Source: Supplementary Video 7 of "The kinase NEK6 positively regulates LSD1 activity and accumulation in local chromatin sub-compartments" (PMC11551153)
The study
The authors ask whether NEK6 affects LSD1 and how the two proteins are organised in the nucleus. They use cell reporters, biochemistry, purified proteins and a light-controlled system called Corelet in living cells.

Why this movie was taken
It is one of two live close-ups of the NEK6 Corelet in human HEK293 cells. Cells were transiently transfected with two parts: a nuclear-targeted ferritin (FTH1) core of 24 subunits carrying EGFP and the light-sensitive iLID domain, and NEK6 fused to mCherry and SspB. Blue light (488 nm) makes iLID bind SspB, so NEK6 is gathered onto the cores. Green should be the EGFP core and red NEK6-mCherry; overlap looks yellow (colour assignment inferred from the tags). Single panel, confocal, 63x objective, 100 x 100 pixels, 21 frames. The file description gives 0.25 s intervals over 20 s of blue light, but 21 frames do not fit both numbers and the methods say 5 frames/s, so the timing is unsure. No clock or scale bar is visible in the first and last frames.

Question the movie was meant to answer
During blue light, how do the NEK6 and core signals change in distribution, shape and position over time?

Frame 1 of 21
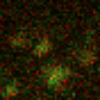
The Corelet in these HEK293 cells tests whether NEK6, a serine/threonine kinase best known for its role in mitosis, can drive its own condensation once many copies are held together. Each nuclear-targeted ferritin core displays up to 24 iLID domains; blue light uncages the SsrA peptide in iLID, SspB binds it within seconds, and the core becomes crowded with NEK6-mCherry. Recruitment alone would only decorate single cores, which are far too small to resolve. Visible bodies require decorated cores to stick to one another, presumably through weak NEK6-NEK6 contacts or shared nuclear partners, and in other Corelets such bodies can fuse and round up like liquid droplets.

Here the system is already clustered: core EGFP and NEK6-mCherry are jointly enriched in about five patches, the largest and most core-rich lying below a smaller neighbour. The overlap fits NEK6 held on cores, but the patches are ragged and the two signals are unevenly mixed, which at this photon noise cannot be read as real internal structure. Faint signal between them may be unassembled protein or background. Because exciting EGFP at 488 nm also activates iLID, this is not a dark baseline. The patches probably formed under earlier light: in what is listed as the study's whole-cell NEK6 Corelet movie, both signals start nearly even and gather into bodies within a few frames. Whether these patches grow, move or merge is the open question.

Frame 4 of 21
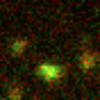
The two central NEK6 Corelet bodies come together until they overlap, and may be coalescing. They keep their spacing at first, close in by frame 3, and by frame 4 form one elongated body with a NEK6-rich shoulder on the side the smaller one came from, while no separate neighbour remains. In other Corelets, contact lets decorated cores bind across the interface and surface tension then pulls the pair round. Here the shape is not round, about 1.3 times as long as wide, so stacking in depth or sticking without mixing is as likely as fusion, and the smaller body could partly have left focus.

The centre of the large body brightens before contact, mainly in core EGFP, while its total NEK6-mCherry hardly changes. The same material probably came into sharper focus or drew together, rather than fresh NEK6-loaded cores arriving. The left body fades and returns, more like movement through the focal plane than disassembly. The bodies shift partly independently, suggesting they diffuse through the nucleus rather than sit anchored, although some shared drift is likely.

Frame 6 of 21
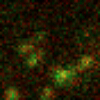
The NEK6 Corelet bodies separate rather than consolidate, so the coalescence proposed in the last note now looks doubtful. By frame 5 a small body carrying both core EGFP and NEK6-mCherry lies apart from the large one, on the side where the NEK6-rich shoulder had been, and by frame 6 the gap widens. The pair may have overlapped in depth or touched without fusing; fission, or a different body entering focus, is also possible.

The large body loses much of its brightness in both signals as it shifts toward its right-hand neighbour, and faint signal now spans the space between them, too weak to call contact. Release of NEK6 alone should leave the core signal, so lost overlap or defocus is likelier, although cores dispersing is not excluded. General bleaching fits poorly, because the lower-left body brightens and another appears below the large one. The right-hand body barely shifts while the others move different ways, which strengthens the case for independent mobility within the nucleus.

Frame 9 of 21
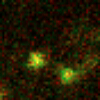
The NEK6 Corelet concentrates into two prominent bodies, while several smaller ones drop from view. On the left, two faint bodies that lie almost edge to edge at frame 6 give way within one frame to a single brighter one, carrying both core EGFP and NEK6-mCherry. This body is oblong at frames 7 and 8 (about 1.4 times as long as wide), with a NEK6-rich end, and more compact by frame 9. The shape change would fit coalescence followed by rounding. However, the new body carries roughly 1.8 times the combined signal of the two faint ones, so pooling them cannot by itself account for it. Material most likely also rose into the optical section, and one body rising while the other left, or a tumbling irregular cluster, would do without any fusion.

The large body becomes brighter and more compact again, which weakens the earlier idea that its cores were dispersing. The gap to its right-hand neighbour narrows at frames 7 and 8, mostly because the large body moves across; the neighbour then fades to a weak trail without clear fusion. The lower bodies vanish within two frames. They lie beside the edge of the imaged field, so leaving the field or the focal plane is likelier than disassembly, since blue light continues to hold iLID and SspB together.

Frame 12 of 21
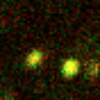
The larger NEK6 Corelet body becomes the dominant condensate, gaining both core EGFP and NEK6-mCherry. It brightens sharply by frame 10, when it is stretched toward the weak trail, then becomes more compact and is bright and nearly round by frame 12. Rounding would fit cohesive, liquid-like contacts among NEK6-bearing cores, although a tumbling irregular cluster could look similar. NEK6-mCherry roughly doubles while core EGFP rises about 1.7-fold, but the core signal is clipped at the centre; in the unclipped rim the NEK6-to-core ratio rises only by about a tenth. Most of the gain therefore looks like whole decorated cores entering the optical section, by growth or by the body rising into focus, though some extra NEK6 loading cannot be excluded.

Fusion with the neighbour is not supported: the trail resolves into a faint, separate patch, with a clearer gap by frame 12, though some transfer of material cannot be excluded. The left body shows no comparable gain, which argues against uniform brightening but not against independent movement in depth. It turns oblong again at frames 11 and 12, so its compact shape at frame 9 was not a lasting rounding. Both main bodies shift the same way between frames 10 and 11, suggesting some shared nuclear drift, while the left one moves about twice as far, so independent motion is added.

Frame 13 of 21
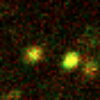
The large NEK6 Corelet body makes the biggest move, travelling nearly half its own width upward in one frame while staying bright in both core EGFP and NEK6-mCherry. The cores therefore travel as one cohesive cluster, with NEK6 still bound. The left body shifts the same way by about half as much, whereas the faint right-hand patch shifts mainly sideways, toward the large body. Since the middle body moves most and the directions differ, neither simple drift nor rotation of a rigid nucleus explains all three. Some drift is likely, with local motion added, probably diffusion within chromatin that constrains each body differently. One step cannot distinguish free from confined movement.

The large body keeps the nearly round, slightly oval outline of the previous frame, about 1.15 times as long as wide, so moving this far does not visibly deform it. The left body becomes more compact and keeps almost the same signal, with core EGFP down by less than a tenth and NEK6-mCherry unchanged within noise. It therefore shows no loss of cores or NEK6. No contact or fusion is visible. A faint patch comes into view beside the lower edge of the imaged field.

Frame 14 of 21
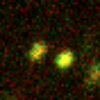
The two main NEK6 Corelet bodies move toward each other, roughly halving the gap between them, while the faint right-hand patch moves the opposite way and separates from the large body. Shared nuclear drift cannot produce these opposed movements, so this is the clearest evidence yet for independent mobility. The large body also turns from its earlier upward path to a mainly leftward one, which fits random diffusion through chromatin better than steady transport. The approach does not imply attraction: the contacts holding cores together act only at short range, and a dark gap remains, so chance or local chromatin movement could explain it.

The large body stays compact and bright in both core EGFP and NEK6-mCherry, so its cores still travel together. The left body becomes obliquely elongated, through deformation, tumbling or motion during scanning. The right-hand patch's departure further weakens the case for its fusion with the large body. A faint lower-left patch nearly vanishes; it lay beside the edge of the imaged field, so it may have left the field or the focal plane.

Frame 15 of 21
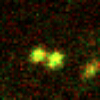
The two main NEK6 Corelet bodies come almost into contact, because the large one takes a second leftward step of about half its width while the left one shifts mainly downward. Only a narrow bridge of mixed signal, about half as bright as the bodies, now separates them. It could be decorated cores beginning to bind across the gap, but the blurred edges of two close bodies would add up to much of the same signal, so fusion is not yet shown.

The left body brightens, more in core EGFP (about 30%) than in NEK6-mCherry (about 10%), and becomes compact again. The large body shows no clear matching loss of cores, so the left body probably rose into focus rather than drawing cores from its neighbour, though spill from the adjoining body and noise could account for part of this uneven gain. If it did rise, the two now lie at similar depth, making real contact more plausible than in frame 4. The large body becomes more angular, which could be deformation, tumbling or noise. The right-hand patch reverses its last step, moving back toward the pair, as expected for local jiggling plus some drift. Two leftward steps are still too few to indicate directed transport or attraction.

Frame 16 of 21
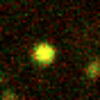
The two main NEK6 Corelet bodies very probably fuse, giving the strongest sign yet of liquid-like behaviour. One nearly round body replaces the pair, lying between their former positions and brighter in both core EGFP and NEK6-mCherry. It is roughly a quarter wider than either parent, about what two similar spheres pooling their volume would give, and it carries roughly nine-tenths of the pair's summed signal, a shortfall that clipping in its bright centre could explain. Across the narrow gap seen in frame 15, NEK6-bearing cores probably bound one another, and surface tension then drew the joined mass round. Rounding was complete within one frame interval, somewhere between 0.2 and 1 s given the unsure timing, which implies mobile contacts rather than a rigid aggregate.

Stacking in depth remains possible, since the apparent merger at frame 4 came apart, but that one was elongated and lopsided; staying single and round would settle it. The right-hand patch takes no part, and a faint lower-left patch reappears beside the edge of the imaged field, so it may have re-entered the field or the focal plane.

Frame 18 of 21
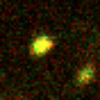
The merged NEK6 Corelet body stays single for two more frames, which strengthens the case for fusion, since the apparent merger at frame 4 was coming apart by the next frame. It is slightly smaller but still nearly round at frame 17, then oblique by frame 18, about 1.2 times as long as wide. The joined cores may be deforming or tumbling within chromatin, or two overlapping bodies may be shifting in depth. The volume match and complete rounding proposed at frame 16 are therefore less secure. Total core EGFP and NEK6-mCherry both fall by about a tenth after frame 16, which fits a small focal shift better than release of NEK6 from its cores; the uneven edges do not establish demixing.

The body moves upward by about a third of its width, over both steps, while the right-hand patch moves down and left, so local motion adds to any shared drift. That patch becomes brighter in both signals by frame 18, as it comes fully inside the imaged field and probably into focus, though recruitment of decorated cores is possible. The lower-left patch fades away at the edge of the field, so it may have left the field or the focal plane.

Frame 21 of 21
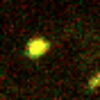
The merged NEK6 Corelet body remains single to the end, six consecutive frames after the two parents met. This makes fusion the best explanation, although bodies stacked in depth are still not excluded. Its outline keeps changing, from oblique to taller at frame 19, blocky at frame 20 and a compact, slightly oblique oval at frame 21. The cores therefore stay cohesive without settling into a lasting sphere, through deformation, tumbling or motion during scanning. The saturated overlap of core EGFP and NEK6-mCherry is broader than at frame 18, probably from better focus, though further recruitment is possible.

The body barely moves between frames 19 and 20, then steps left by about a quarter of its width while the right-hand patch moves down and right, again showing independent mobility. That patch dims and returns in both signals, favouring focal movement over the recruitment considered at frame 18. Without a dark phase or a core-only control, the movie cannot show that light or NEK6 caused the clustering.

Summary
Blue light lets SspB-tagged NEK6 bind iLID on ferritin cores, so each core displays many NEK6 copies. Cores that then stick together, presumably through weak NEK6 contacts, form visible bodies. With 0.2-1 s between frames, the movie spans about 4-20 s. At frame 1 about five faint, ragged patches already carry core EGFP and NEK6-mCherry. An apparent merger at frame 4 comes apart by frames 5-6. By frame 9 (1.6-8 s) two bodies dominate, and the larger brightens in both signals by frame 12, through growth or better focus. The bodies move partly independently, and from frame 13 the large one travels up, then left, nearly touching its neighbour at frame 15. At frame 16 (3-15 s) one brighter, nearly round body replaces the pair, with about nine-tenths of their summed signal. It stays single through frame 21 while changing outline, so its cores probably fused into one cohesive condensate. The right-hand patch remains separate.

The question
The movie answers the question partly. Core EGFP and NEK6-mCherry stay together, from several faint, ragged patches (frame 1) to two main bodies (frames 9-13), then one bright body with a separate, fainter patch (frames 16-21). They do not change in strict proportion: NEK6 rises somewhat more than core in the large body, though clipping blurs this. Shapes vary between oblong, angular and nearly round. Positions shift by up to about half a body width per frame (frames 13-15), partly independently. Frames 15-16 give the best evidence for fusion, supported by persistence to frame 21; the study's other coalescence close-up (video 6) shows a similar pair become one lasting body. A single optical section cannot separate growth from focal movement or exclude stacking, and saturation and timing limit any rates. This movie has no dark phase. In the whole-cell movie listed as NEK6 (video 5), nearly even signal gathers into bodies within a few frames of imaging, consistent with light-driven clustering, but without a core-only control NEK6 is not shown to be the cause.

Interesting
First, the pair becomes one near-round body within one frame (15-16). This could mean low viscosity relative to surface tension. Confidence is moderate for fusion, low for fluidity, because optical blur also makes small bodies look round. Fast z-stacks of many fusions, with FRAP, would test both.

Second, the bodies take steps of up to half their width, sometimes in opposite directions (frames 13-15). In U2OS nuclei, Corelet condensates move subdiffusively and condensates favour chromatin-poor regions (PMC12254321), so these may occupy such space or lie outside the nucleus, whose boundary is not visible. Confidence is high for relative motion, low for its cause. Tracking in 3D with DNA and nuclear-envelope markers would distinguish these.

Third, the merged body stays together but swings between nearly round and about 1.2 times as long as wide (frames 16-21), no more elongated than its parents were. Tumbling, chromatin forces, partial gelation or scan distortion could explain this; confidence is low. Because NEK6 is a kinase, its activity might tune core cohesion, although nothing here shows that. Kinase-dead NEK6, core-only cells and light-off recovery, imaged without saturation, would test it.

